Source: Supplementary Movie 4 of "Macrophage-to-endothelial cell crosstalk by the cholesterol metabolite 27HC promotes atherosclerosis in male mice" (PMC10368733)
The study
The authors ask how high cholesterol is linked to vascular inflammation. They manipulate, in mice, the enzyme cyp27a1 that makes 27HC, and the estrogen receptor ERα in endothelial cells, which can bind 27HC, and examine leukocyte-endothelial adhesion and artery lesions.

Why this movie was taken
It is one of four conditions (floxed control or endothelial ERα-deficient mice, each given vehicle or 27HC). This one is a floxed control male (ERα fl/fl, endothelial ERα present), 4 weeks old, injected under the skin with 27HC (20 mg/kg) daily for 3 days. On day 4 rhodamine-6G was injected to label leukocytes (shown in green), and the exposed mesentery of the anaesthetised mouse was filmed by intravital microscopy at 400x. Single panel; no clock or scale bar is visible and the frame interval is not stated. Many frames in the file are repeats.

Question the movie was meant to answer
How do labelled leukocytes move in, and interact with the wall of, mesenteric microvessels in a control mouse given 27HC?

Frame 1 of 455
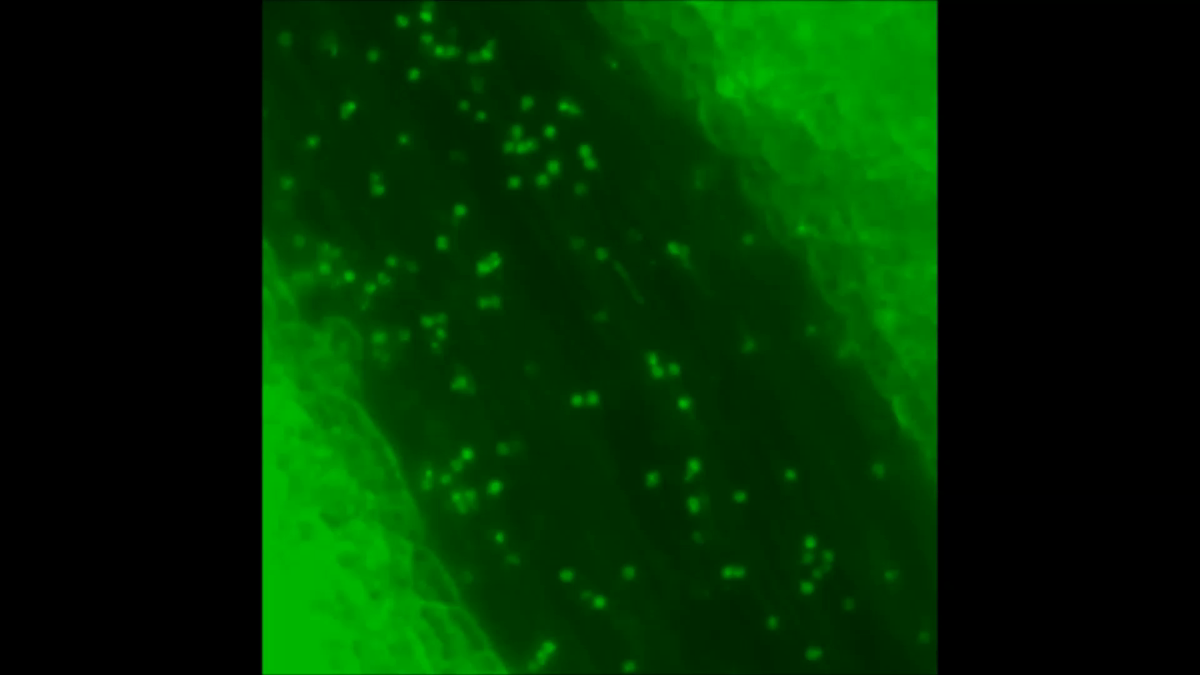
The dark diagonal channel is the lumen of a mesenteric vessel, probably a venule, and leukocytes are travelling through it or touching its lining. Rhodamine-6G accumulates in mitochondria, so the nucleated leukocytes stand out while red cells and plasma stay dark. The flanking tissue also takes up dye, and its rounded, thin-rimmed outlines suggest mesenteric fat. The channel is some twenty or more leukocyte diameters across, large for a microvessel.

In venules generally, endothelial selectins catch leukocytes from the stream and make them roll; chemokine-activated integrins then bind ICAM-1 and VCAM-1 and arrest them. This mouse retains endothelial ERα, so the movie probes how leukocytes behave at the wall when 27HC can act on that receptor. Attributing any effect to 27HC or ERα needs the other three conditions.

Many dozens of leukocytes are already in view, singly and in small groups, spread over the vessel's face as well as near its edges. Compact, round cells are probably slow or attached to the near or far wall, whereas a faint streak in mid-channel probably marks a cell carried quickly by flow. Some close pairs may be one moving cell recorded twice by frame blending. One frame cannot separate rolling from firm adhesion; persistence of position will.

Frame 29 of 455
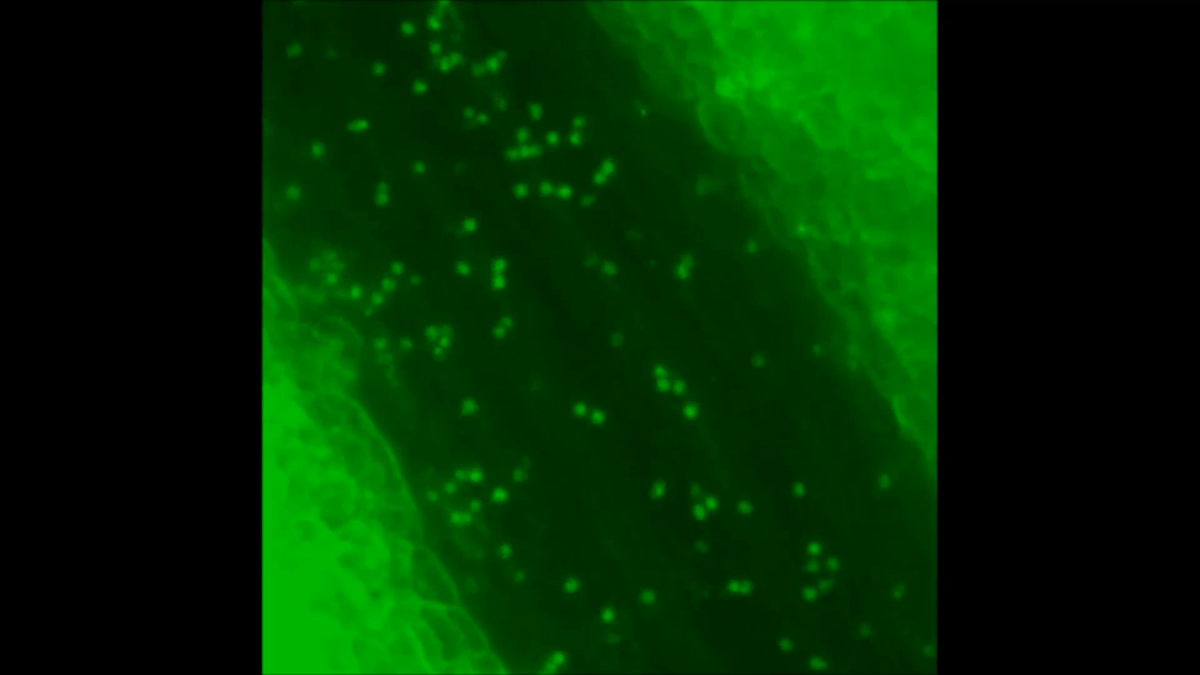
Most of the leukocytes on the vessel wall are rolling rather than firmly stuck. Nearly all creep the same way along the vessel axis while the flanking fat stays fixed, so this is not tissue drift. Many advance only about half to one cell diameter and some about two, whereas faint axial streaks appear and vanish mid-channel, probably leukocytes carried freely in the stream.

Neighbours under similar flow move at different speeds: in the upstream cluster, one cell draws level with and passes two slower companions. That suggests each cell's speed is set by its own bonds. Rolling elsewhere depends on selectins catching PSGL-1 and similar ligands, with bonds breaking at the rear as new ones form in front; that probably applies here, but is not labelled.

Several close pairs persist and pivot as one member advances, so these are real neighbours, not the frame-blending duplicates I suggested earlier. A few cells near the margin barely move, but this span is too short, and its duration unknown, to call them arrested.

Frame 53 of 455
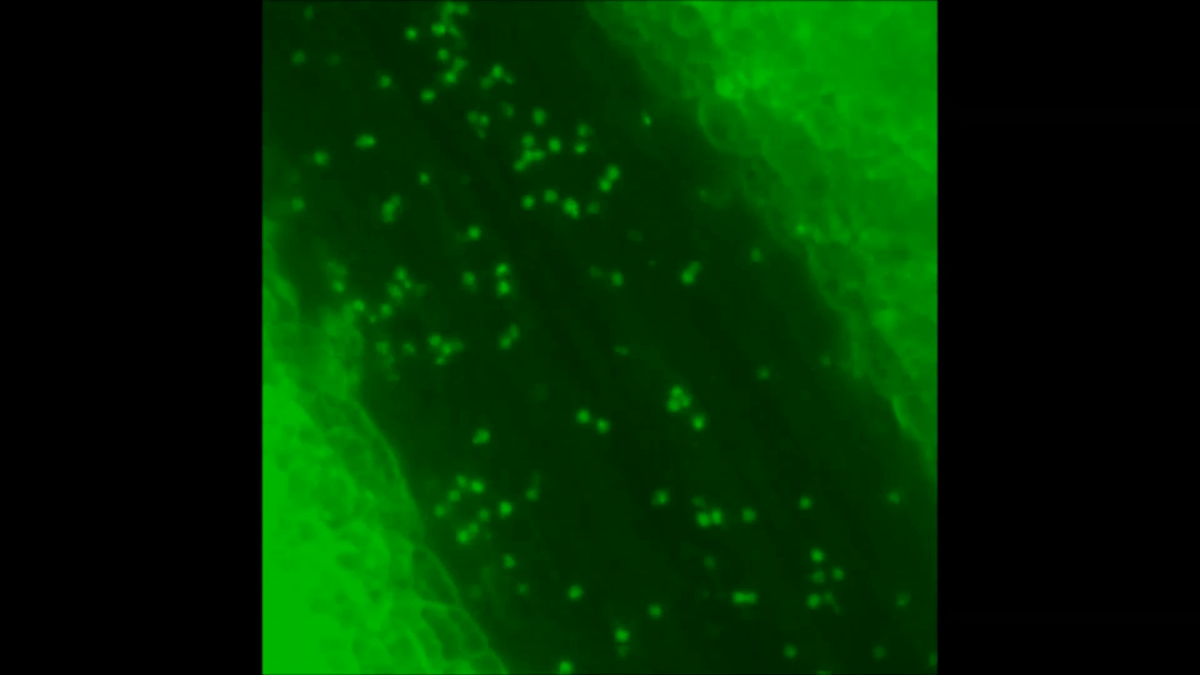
Rolling continues as a steady traffic: leukocytes enter from the upstream end as others advance downstream, and no obvious build-up of stuck cells appears. Speeds still differ widely. One isolated cell near the fat-lined margin travels about two cell diameters, while the pair in mid-vessel downstream of it manages only about half of one. The slow cells near the margin flagged earlier also edge downstream, by about a quarter to a third of a diameter, which argues for very slow rolling over full arrest.

Groups reshape as their members roll. In the central group, the trailing leukocyte catches up with the two ahead, making a tight trio. Uneven bonding to the endothelium probably causes this; shielding from flow by neighbours, or leukocyte-leukocyte contacts, could also contribute. Faint streaks in mid-channel indicate that blood is still flowing past.

The upstream fat border brightens because something moves onto it: near frame 44 a diffuse bright patch steps downstream onto a rounded fat cell and lingers there, while the neighbouring fat stays still. It is probably out-of-focus leukocytes rolling beneath the fat and distorted by it, so it cannot be counted as new recruitment.

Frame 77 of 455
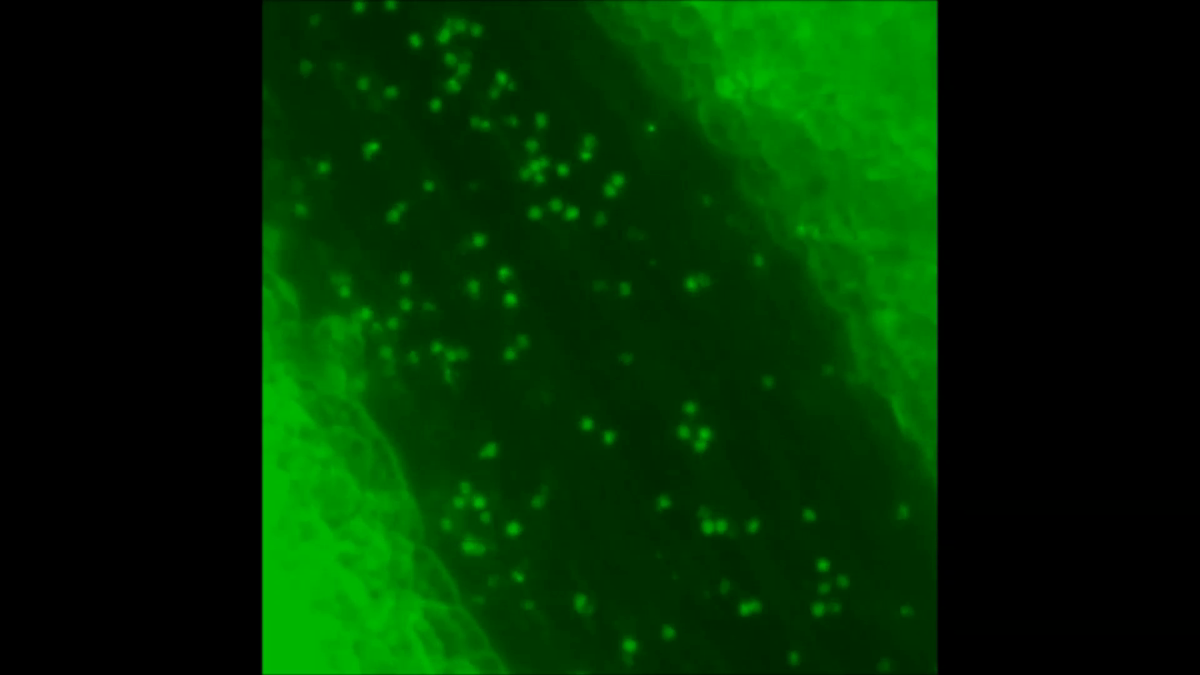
The leukocytes keep rolling, and this interval suggests their groups are mostly temporary traffic jams rather than bound clumps. The tight trio in the central group has come apart. One member moves up beside the cell leading the group and passes it, another follows more slowly, and the rear one lags. Shared flow does not easily explain such different advances among neighbours, so uneven selectin bonding, through differences in ligand or in the endothelium underneath, is the likelier cause. Strong leukocyte-leukocyte adhesion should have kept the trio together.

Another close pair upstream also opens up, its front cell advancing about one diameter while its partner barely moves. The mid-vessel pair stays loosely together, creeping by half to one diameter.

New leukocytes enter from upstream, so delivery continues without obvious accumulation. Some cells shift only slightly, but I cannot identify convincing lasting arrest. The leukocytes as a group advance by a similar small step from one distinct image to the next, so a larger step by one cell belongs to that cell.

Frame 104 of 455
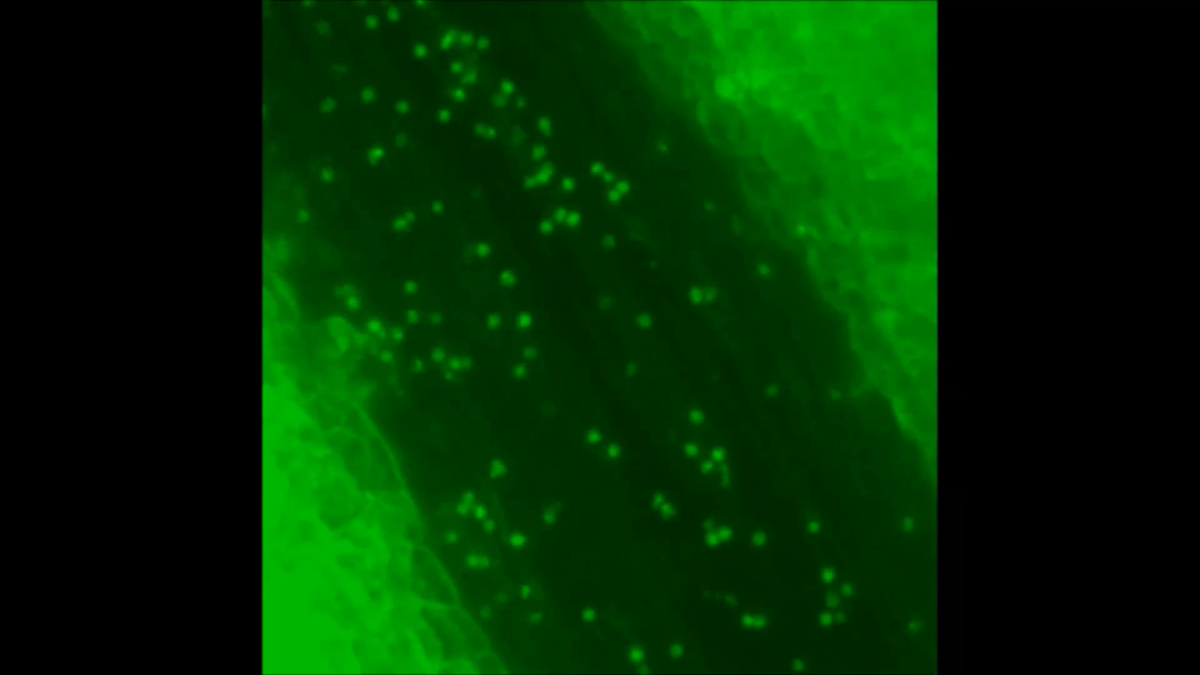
The leukocytes are still rolling at widely different speeds, and jams form as well as break up. Near the flow-facing centre of the upstream field, a trailing pair advances about one and a half to two diameters while the pair just ahead covers about half of one, so the four close into one cluster. Nearby, a loose trio tightens because its rear cell outpaces its front one. Bunching therefore needs no attraction between leukocytes, although contact or shielding from flow could prolong it.

Mid-field, one leukocyte rolls more than two diameters while its neighbour creeps about a third. That contrast again fits cell-specific bonding, probably selectin-mediated. One member of the dense upstream cluster disappears, perhaps by speeding past or detaching; its route is unclear. Conversely, a lone downstream leukocyte gains a close companion, so attachments are probably turning over.

The slowest cells on the vessel face still inch downstream, so I cannot identify clear firm arrest here.

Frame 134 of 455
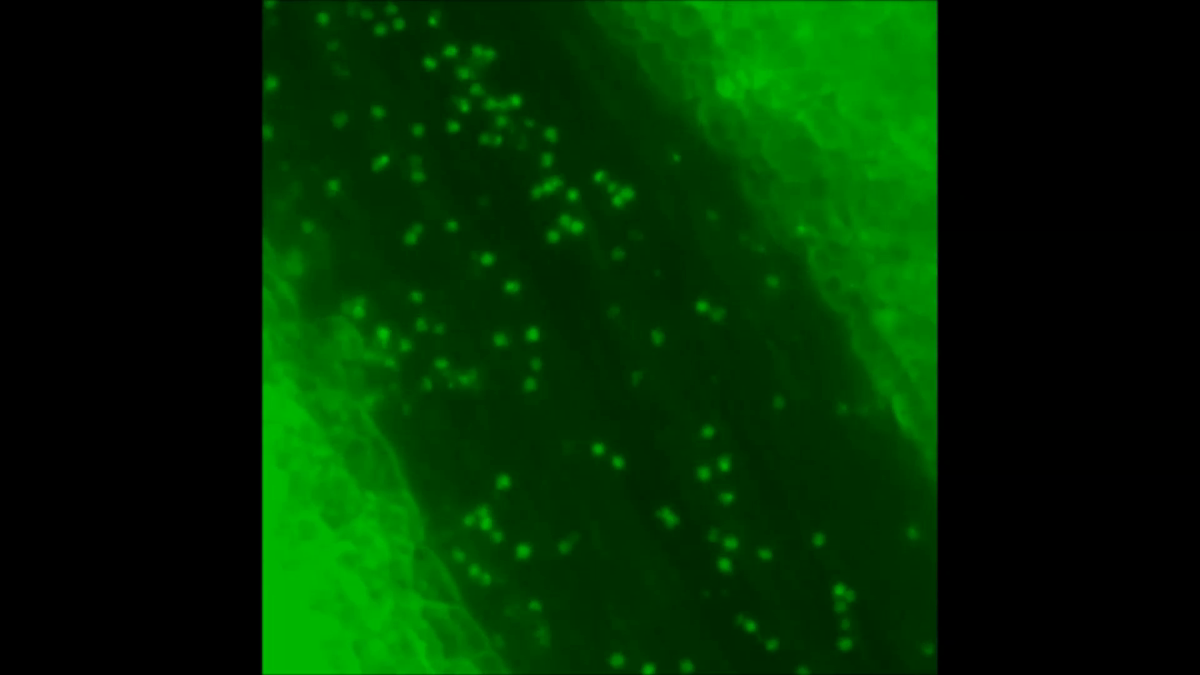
The leukocytes are still rolling, and this interval shows that one cell's speed can change as it travels. A lone leukocyte at the downstream end creeps at first, then speeds up and covers about three diameters in all, while a mid-vessel pair nearby advances steadily by less than one. The pair's pace argues against irregular frame timing or a flow surge; the lone cell is probably held by fewer selectin bonds, or has met endothelium with fewer ligands.

Downstream groups string out along the flow. In the farthest, one cell rolls about two diameters past a companion that moves only half of one, and a trio nearer mid-vessel splits the same way. Upstream groups creep more uniformly, mostly keeping their arrangement.

Several faint, round leukocytes toward the opposite margin also creep, so they are probably rolling on out-of-focus parts of the curved wall rather than flowing freely. New cells enter upstream, and again I see no clear arrest.

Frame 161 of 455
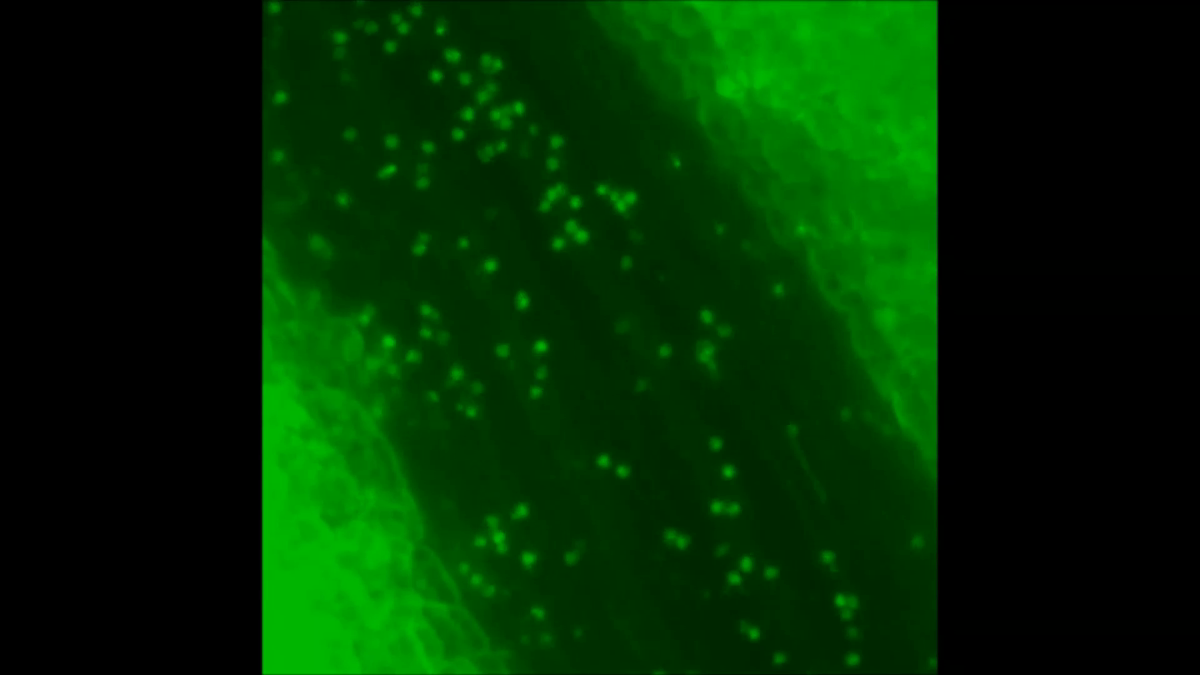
The leukocytes keep rolling, and one shows how quickly the wall can change a cell's speed. Beside the downstream cluster, it creeps, then lurches forward by almost a cell diameter in a few frames and slows again as it draws level with a neighbour. That neighbour and the mid-vessel pair move little during the lurch, so a flow surge or frame timing is unlikely. Probably a few load-bearing selectin bonds let go before new ones formed; contact with the neighbour might also have helped slow it.

Beside another mid-channel pair, a diffuse blur appears near frame 158 and, by the last frame, sharpens just downstream into a bright, irregular leukocyte signal. Going from blurred to compact suggests one or more cells slowing out of the stream, perhaps helped by the pair, but only persistence would show capture. A long, thin streak nearby probably marks a freely flowing cell, far faster than the rollers.

The slowest wall cells still edge downstream, by about a third of a diameter, so firm arrest remains unproven.

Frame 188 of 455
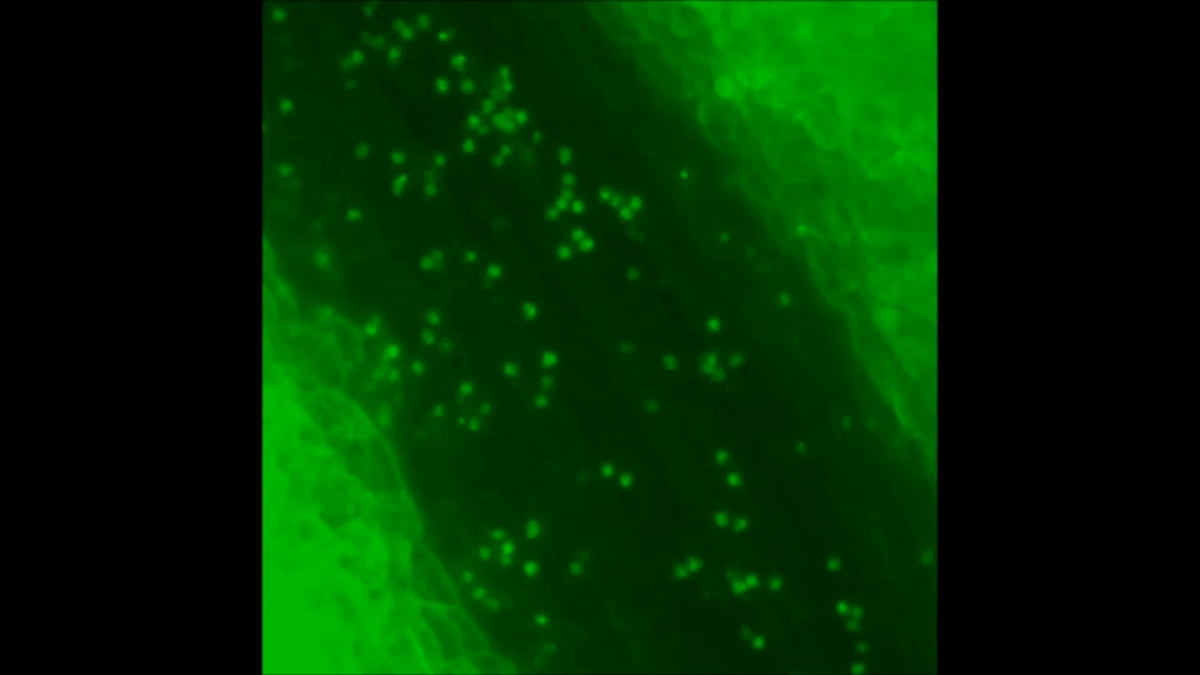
The leukocytes keep rolling, and the irregular signal that appeared mid-channel now looks more like cells held on the wall than cells passing by. It persists, creeps downstream by less than one diameter, and resolves into at least two close cells. Capture from the stream therefore seems likely, although the moment of contact was not seen. One leukocyte that was upstream has since rolled about two diameters to draw level with it.

Upstream, two trailing leukocytes advance one to one and a half diameters and close on a slower cluster, lengthening the jam. Elsewhere, close pairs swing around each other, as one partner rolls faster while both stay near. Such turning probably reflects unequal selectin bonding, with brief contact between the cells also possible.

One small spot at the opposite fat-lined margin stays fixed while a nearby leukocyte creeps. It could be an arrested or emigrated leukocyte, but also a labelled tissue cell. On the vessel face, even the slowest cells still edge forward.

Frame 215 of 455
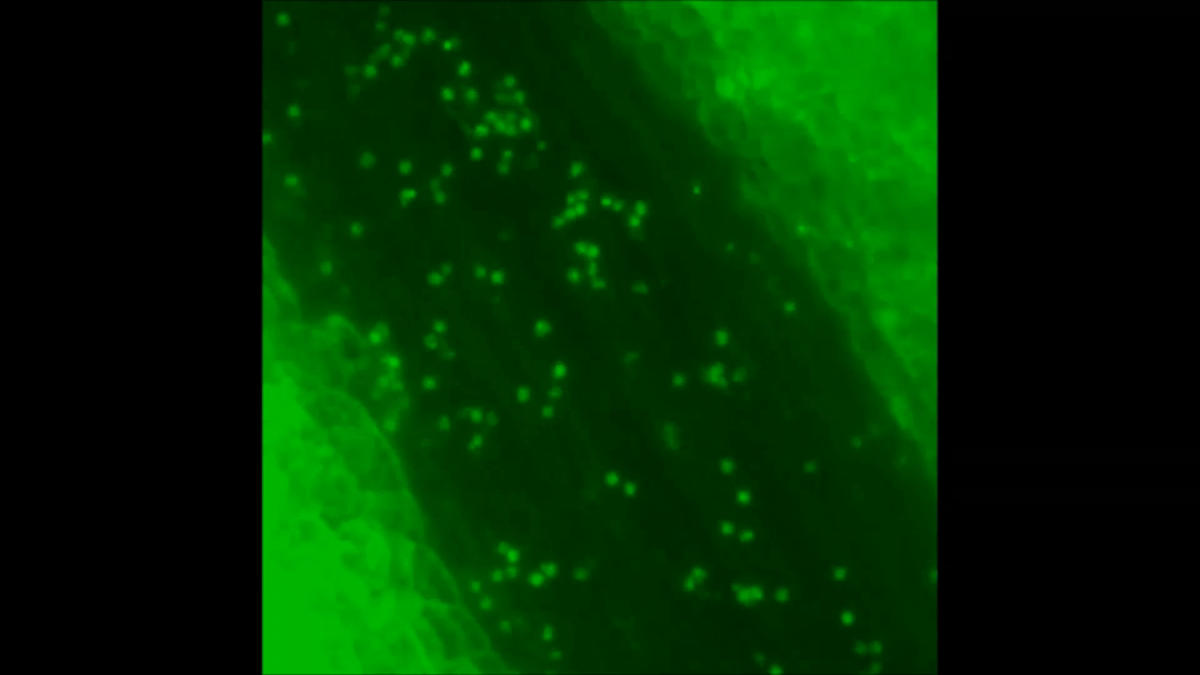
The vessel wall has very probably just captured leukocytes from the flowing blood. A streak, likely a freely carried cell, runs toward one of the upstream clusters. A few frames later, a blurred, irregular signal reaches the trio just downstream, and it then sharpens into what look like two cells at the trio's downstream side. Over the last frames these creep at much the same pace as their neighbours. I can't be sure the streak is the same material, but going from fast and blurred to slow and distinct fits tethering, probably through selectins. Contact with the trio could have helped, since attached leukocytes elsewhere catch passing ones.

Farther downstream near the fat, one leukocyte creeps, then lurches more than a diameter to sit beside a slower neighbour, again suggesting bond release and braking. In the farthest group, companions roll ahead and leave one behind. The fixed spot at the opposite margin has still not moved, but on the vessel face I see no clear arrest.

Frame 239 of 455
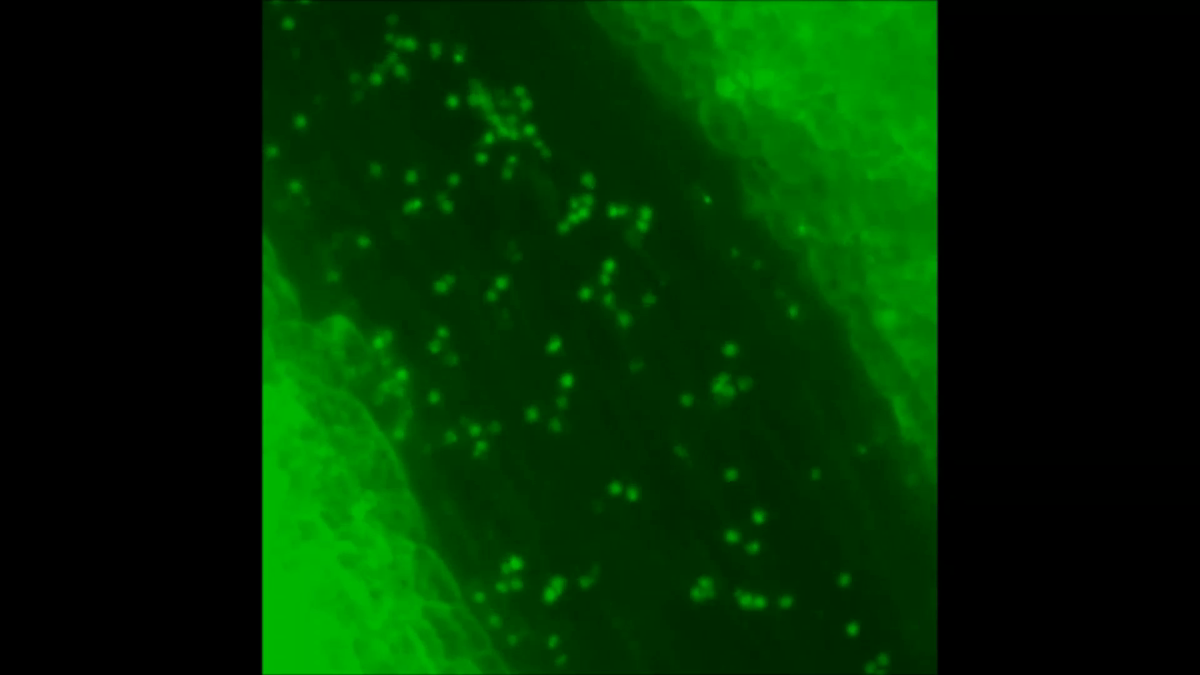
Leukocyte rolling continues, and the clearest event is a jam that lines up and then releases a cell. In the group just downstream of the crowded upstream clusters, two rear cells swing until most of the group forms a column along the flow. One leukocyte then leaves the front, ending more than a diameter ahead, while a cell beside the column creeps on. The front brightens just before this, as if two cells overlap, so a trailing cell may have passed through, or the lead cell may simply have lost bonds and sped up. Either way, contact did not hold it.

Farther upstream, a leukocyte rolls over a diameter into the rear of the dense cluster, where several cells now form a tight knot. In the last frame that knot smears out downstream toward the cluster's core: its members are probably lurching forward together, though fast cells arriving from the stream could add to the blur.

Between the two, a close pair looks like three cells for several frames, then two again, possibly a short-lived tether. The slowest cells on the vessel face still advance about half a diameter, so firm arrest remains unproven.

